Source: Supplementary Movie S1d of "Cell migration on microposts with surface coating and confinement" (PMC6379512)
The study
The authors make arrays of silicone (PDMS) microposts, coat them with the adhesion protein fibronectin either only on the post tops or all over, vary the gap between posts, sometimes add a cover above, and film how MC3T3-E1 osteoblastic cells (a mouse line) behave on them.

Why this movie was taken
It is one of a set comparing coatings and post spacings. From the file order and text, this is the array with fibronectin all over, a 5 µm edge-to-edge gap and no cover. Posts are 3 µm in diameter, 13.4 µm tall, in a hexagonal array, seen end-on as a regular grid of dark round spots. The image is grey, apparently transmitted light, with no fluorescent marker. The blue mark is probably the authors' manual track of one cell, not a stain. The methods give time-lapse imaging at 1 min intervals for 6 h; the interval between the 57 frames of this file is not stated. No clock or scale bar is printed.

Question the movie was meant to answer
How do cell shape and position behave over time on fully coated posts with this spacing?

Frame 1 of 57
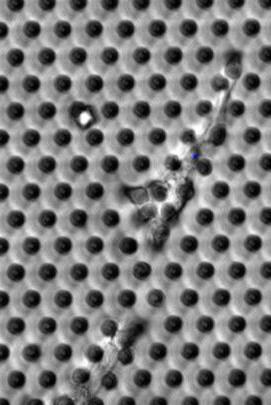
MC3T3-E1 cells are bone-forming lineage cells that grip fibronectin through integrins, which connect to actin. In such cells actin polymerisation pushes protrusions forward, while myosin II contracts the network and pulls on the adhesions; migration requires new grip at the front and release at the rear. Here a cell can hold only discrete, flexible posts and must bridge the gaps between them. Because fibronectin also coats the post sides and floor, it could sink between posts as well as ride on top, though this end-on view cannot settle its depth. The experiment asks how this choice of footholds affects shape and movement.

The marked cell is already attached, stretched and pulling. Its broad end engages a cluster of posts, and a thin process reaches a distant post at the opposite end. Posts at both extremities look smeared, their paler discs, probably the tops, shifted toward the cell by roughly 3 µm judging from the 8 µm lattice pitch, while uncovered posts stay regular. That inward bending indicates contractile tension along the whole cell. The broad end is probably the front and the process a tail, but one frame cannot show direction. A second elongated cell at the lower edge similarly distorts a post.

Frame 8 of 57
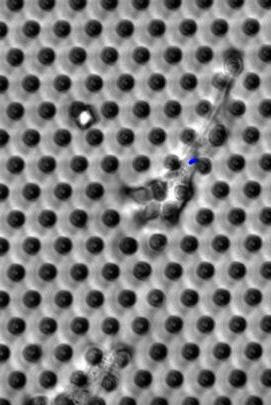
Both cells are letting go of footholds, and the freed posts confirm the earlier reading of tension: they spring back into the lattice, so their bending was elastic and held by the cells. The lower cell loses its far post abruptly; the post straightens and the cell's tip withdraws about one row. Its load then probably passes to the next row, where a post becomes more distorted. Adhesion failure under myosin-driven pull would explain such sudden recoil.

The marked cell gives up the farthest post of its broad end more slowly, as the post eases back over several frames, suggesting gradual adhesion slippage or weakening. A neighbouring post bends further toward the cell body, consistent with load redistribution, while the post at the distant thin process partly straightens but stays held. The cell is exchanging tension among footholds with little net movement. Losing grip at the broad end weakens my earlier guess that it is the front.

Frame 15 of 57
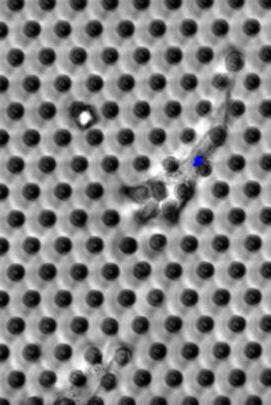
The marked cell stays anchored while its long process goes through a transient reinforcement and then a loss of load. The process first broadens and darkens toward the distant post, as if cytoplasm or actin-rich material were moving in, then narrows again to a faint strand running along a line of posts. The distant post straightens by roughly half of its remaining deflection, so tension falls there without complete release. Waning contractility or slipping adhesions could both explain this. At the broad end the cell keeps the same posts bent inward, perhaps slightly less than before. The tracking mark moves only a micron or two, so shape and force are changing more than position.

The lower cell does not recover its lost far post. Instead it abruptly bends the post beside it in the same row, holds it for about six frames, then lets it spring straight. Its granular cytoplasm also thins here, leaving a slender strand. This suggests that it tries another foothold within reach, whose adhesion also fails before it can support an advance.

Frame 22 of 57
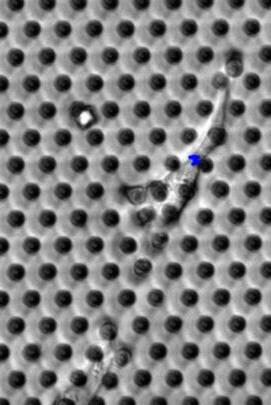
The marked cell probes outward from its broad end and pulls harder on both extremities. It briefly engages one post beyond the cluster, via a faint strand, and drops it by the next frame. Its grip shifts to a neighbouring line, where one post leans increasingly toward the cell and a second, a row farther out, abruptly leans the same way. The connection to that outer post is barely resolved, so a very thin protrusion is the likely link.

As these footholds load, older outer posts of the cluster relax, one of them markedly. The distant post at the opposite end bends back from about 1.5 to over 3 µm and its process becomes a taut taper. Opposing pulls must balance, so firmer grip at one end probably lets myosin II build tension along the cell. This makes the broad end a plausible front again, but the body barely moves.

The lower cell also abruptly regains its lost post and still holds it, continuing its grip-and-release cycle.

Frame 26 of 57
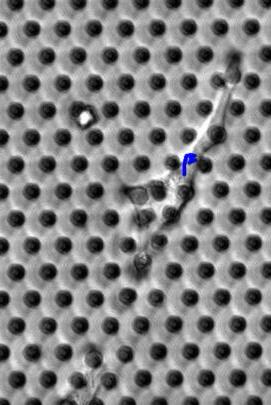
The marked cell turns its weak outer contact into a loaded foothold, and tension rises along its whole length. The outer post beyond the broad end leans progressively toward the body, from about 1 to 3 µm, while fine cell material appears on it and a faint strand now links it to the cluster. This supports the earlier guess of a thin protrusion. The nearer post beside that path straightens somewhat, so load probably shifts outward. By the end a post one row farther out just begins to lean inward.

The distant post at the opposite end is dragged further, from roughly 3 to over 4 µm, without letting go. The tracking mark advances about 3.5 µm toward the broad end, spread over several frames, while the posts under the body stay bent. Protrusion at the broad end and resistance behind strengthen the case for front and tail.

The lower cell again abruptly loses its outermost held post; a side post straightens as its tip withdraws, and the post one row back then bends more, consistent with load transfer.

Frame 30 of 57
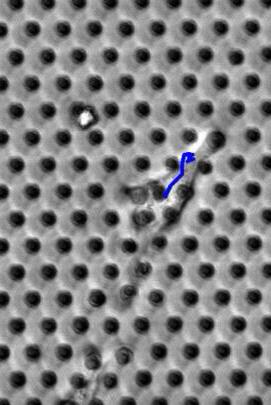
The marked cell completes a migration step: its rear lets go and recoils after its front has gripped a new foothold. The post one row beyond the earlier outermost contact is already clearly bent inward while the tail still strains at its distant anchor. One frame later that anchor springs nearly upright; the tail briefly loads the next post, drops it leaving a slender strand, and withdraws to a post much nearer the body, which leans further inward. The tip retreats roughly 17 µm in three frames, probably adhesion failure under myosin-driven pull followed by recoil. This strongly supports the front and tail assignment.

At the front, the older outer post relaxes from about 3 to 1 µm, through load transfer outward and perhaps loss of opposing pull, yet the cluster stays bent, so tension persists. The tracking mark advances about 7 µm frontward, chiefly around and after release, suggesting the tail had been restraining the body.

The lower cell bends a side post slightly more without regaining its far one.

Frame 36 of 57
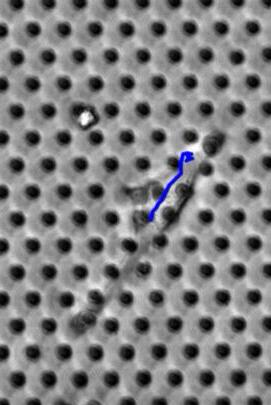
The marked cell extends its front to a new foothold and loads it as its grip moves off an older one. The outer post begins to lean inward within a frame or two and reaches roughly 3 µm, with dark cell material gathering around it. A neighbouring post on the same line then bends, while the older front post beside it springs upright. The leading process now takes a straighter path along this line, probably because tension straightens it once its side anchor lets go.

At the rear, the new anchor bends progressively from about 1.5 to 3.5 µm, so tension is rebuilding after the earlier release. The tracking mark advances another 7 µm in uneven steps with no tail detachment, yet the cluster of posts under the body stays bent in place. The cell's contents, perhaps including the nucleus, may therefore be moving forward inside a body that keeps its old grips.

The lower cell drops its side post, then the two posts behind it, and retreats almost out of view; its posts straighten. Repulsion by the approaching front is possible, but no contact is resolved, and its own adhesion failure explains this equally well.

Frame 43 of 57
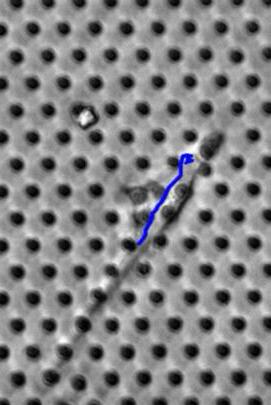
The marked cell reaches past its loaded front post and lays a thin, straight process onto posts about two rows farther out. First the process narrows into a taut strand. Then its old front post springs from about 3 to 1 µm of bending and loses its surrounding dark material, and within a frame or two fine material reaches the farther posts, which lean slightly inward. Slipped adhesion or load transfer to a new foothold could explain this rebound, since a faint strand already extends beyond the post when it straightens.

The rear anchor still holds and bends further, from roughly 3.5 to nearly 5 µm, so the cell as a whole stays under tension, with the body cluster probably sharing the opposing pull. The tracking mark moves about 7 µm frontward, mostly early on, before slowing and resuming.

The lower cell regrips the last post it had dropped, about two rows behind its original reach. The post is bent most of the time, easing briefly, as the front approaches, which weakens the repulsion idea but does not show renewed advance. The two cells now work on adjacent posts, so ownership of the outermost fine material is uncertain and contact cannot be excluded.

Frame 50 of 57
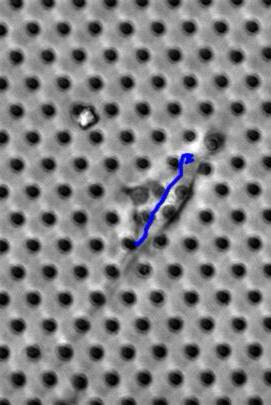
The marked cell loses its advanced grip, and tension falls along its length without the tail letting go. Its leading process first pulls into a taut strand reaching the far posts. It then quickly thins and fades back toward the body, leaving the posts it touched close to upright. As this happens, the rear anchor springs from nearly 5 to about 2.5 µm of bending, after a brief partial easing and reloading. Since opposing pulls must balance, failure of the weak front adhesions would unload the rear; a drop in myosin-driven contraction or slippage at the rear could also explain it, and the order is not resolved.

The posts under the body stay bent, so this cluster probably carries most of the remaining load. The tracking mark advances only about 1 µm: reaching new posts does not move the body unless the grip holds.

The lower cell drops its far post and then bends it again, continuing its cycle.

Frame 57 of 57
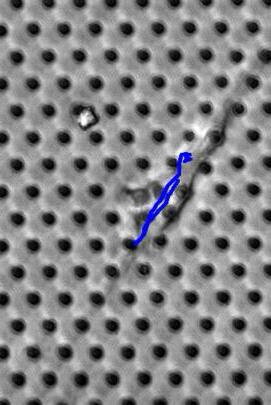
The marked cell reverses polarity: its former tail becomes the leading end. Dark cell material first gathers around the old rear anchor, then a process grows outward from it and reaches a post about two rows beyond, which takes up material and leans toward the cell. By the last frame that post is upright again, and the process has swung onto a straighter neighbouring line, bending a nearer post with a faint strand continuing beyond. The old anchor eases from about 2.5 to near 1 µm, consistent with load moving outward.

At the old front the remaining strand fades, while posts under the body stay bent. The tracking mark turns back at frame 51, at first along its own path, and covers roughly 20 µm by the end, so the tracked point follows the new front while the body keeps its grips.

Losing grip at one end probably let Rac-driven actin assembly take over at the better-anchored end, though no signalling is visible. Contact with the lower cell is an alternative: MC3T3-E1 cells touching osteoclasts collapse their protrusions and form new ones away from the contact (PMC5482063), but no contact is resolved here. My front and tail labels were therefore temporary.

The lower cell drops, regains and finally releases the post nearest its retreat.

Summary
The MC3T3-E1 cell works as a contractile bridge: adhesions hold separate posts, internal tension, probably from myosin II, bends them inward, and bending reports how load is shared. At frame 1 it already strains across a post cluster and a distant anchor. Through frame 22 it swaps footholds with little displacement. During frames 22–30 it loads new posts at its broad end, then the tail snaps free and recoils about 17 µm. By frame 43 its process reaches posts two rows beyond its previous front foothold while the rear anchor bends nearly 5 µm. By frame 50 the front grip fails and tension falls. From frame 51 the mark turns back, and by frame 57 the former tail has extended as the new front. The mark travels about 27 µm outward and about 20 µm back. The lower cell never recovers its original far post; it grips and drops a neighbour of that post twice, retreats by about two rows, and then repeatedly regrips one nearer post. Real times are unknown because the frame interval is not stated.

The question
Partly answered. On this array the cell stays elongated, with a broad body and changing thin processes, never rounding up. Its marked position is nearly static early (frames 1–22), moves toward the broad end (frames 22–43), pauses (43–50) and reverses (51–57), leaving a net displacement of only about 7 µm. Frames 1, 30, 43 and 57 show this best. The ends relocate, but the posts under the body stay gripped, so position depends on whether new grips hold. In two other movies of the set with the same number of frames (S1b and S1c) the track stays within one post pitch, against about 3.5 pitches here. Their conditions are not labelled in the files and each has one tracked cell, so this cannot show that 5 µm spacing or full coating causes the difference. End-on views cannot establish whether the cell sits on or between posts; in related work post sides are blocked specifically to stop MC3T3-E1 cells becoming trapped between posts (PMC9814462).

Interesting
First, several posts under the body remain bent from frame 1 to 57 while the mark travels out and back. This weakens a reading of whole-body migration: the nucleus or cytoplasm may shuttle inside an anchored cell whose ends extend and retract. Persistence is fairly certain, the interpretation moderate. Nuclear and membrane labels with confocal depth imaging would test it.

Second, polarity reversal follows loss of front grip (frames 50–57), while the opposite end stays anchored. Adhesion failure might trigger reversal, but so might contact with the lower cell, whose held post lay beside the front's farthest reach; MC3T3-E1 cells repolarise after touching osteoclasts (PMC5482063). One event gives low confidence in either. Laser-cutting the leading process of an isolated cell while imaging a Rac activity sensor and post bending would test whether lost grip is enough.

Third, the lower cell comes back to particular posts, first one (frames 9–14 and 21–23), then another two rows nearer (frames 38–44, 49–50 and 52–55). Adhesive remnants, a persistent thin membrane strand, or simply few reachable posts as it retreats could explain this. The repetition is clear, the cause a guess. Membrane and paxillin imaging would reveal strands or remnants; changing which posts carry fibronectin would test reachability.

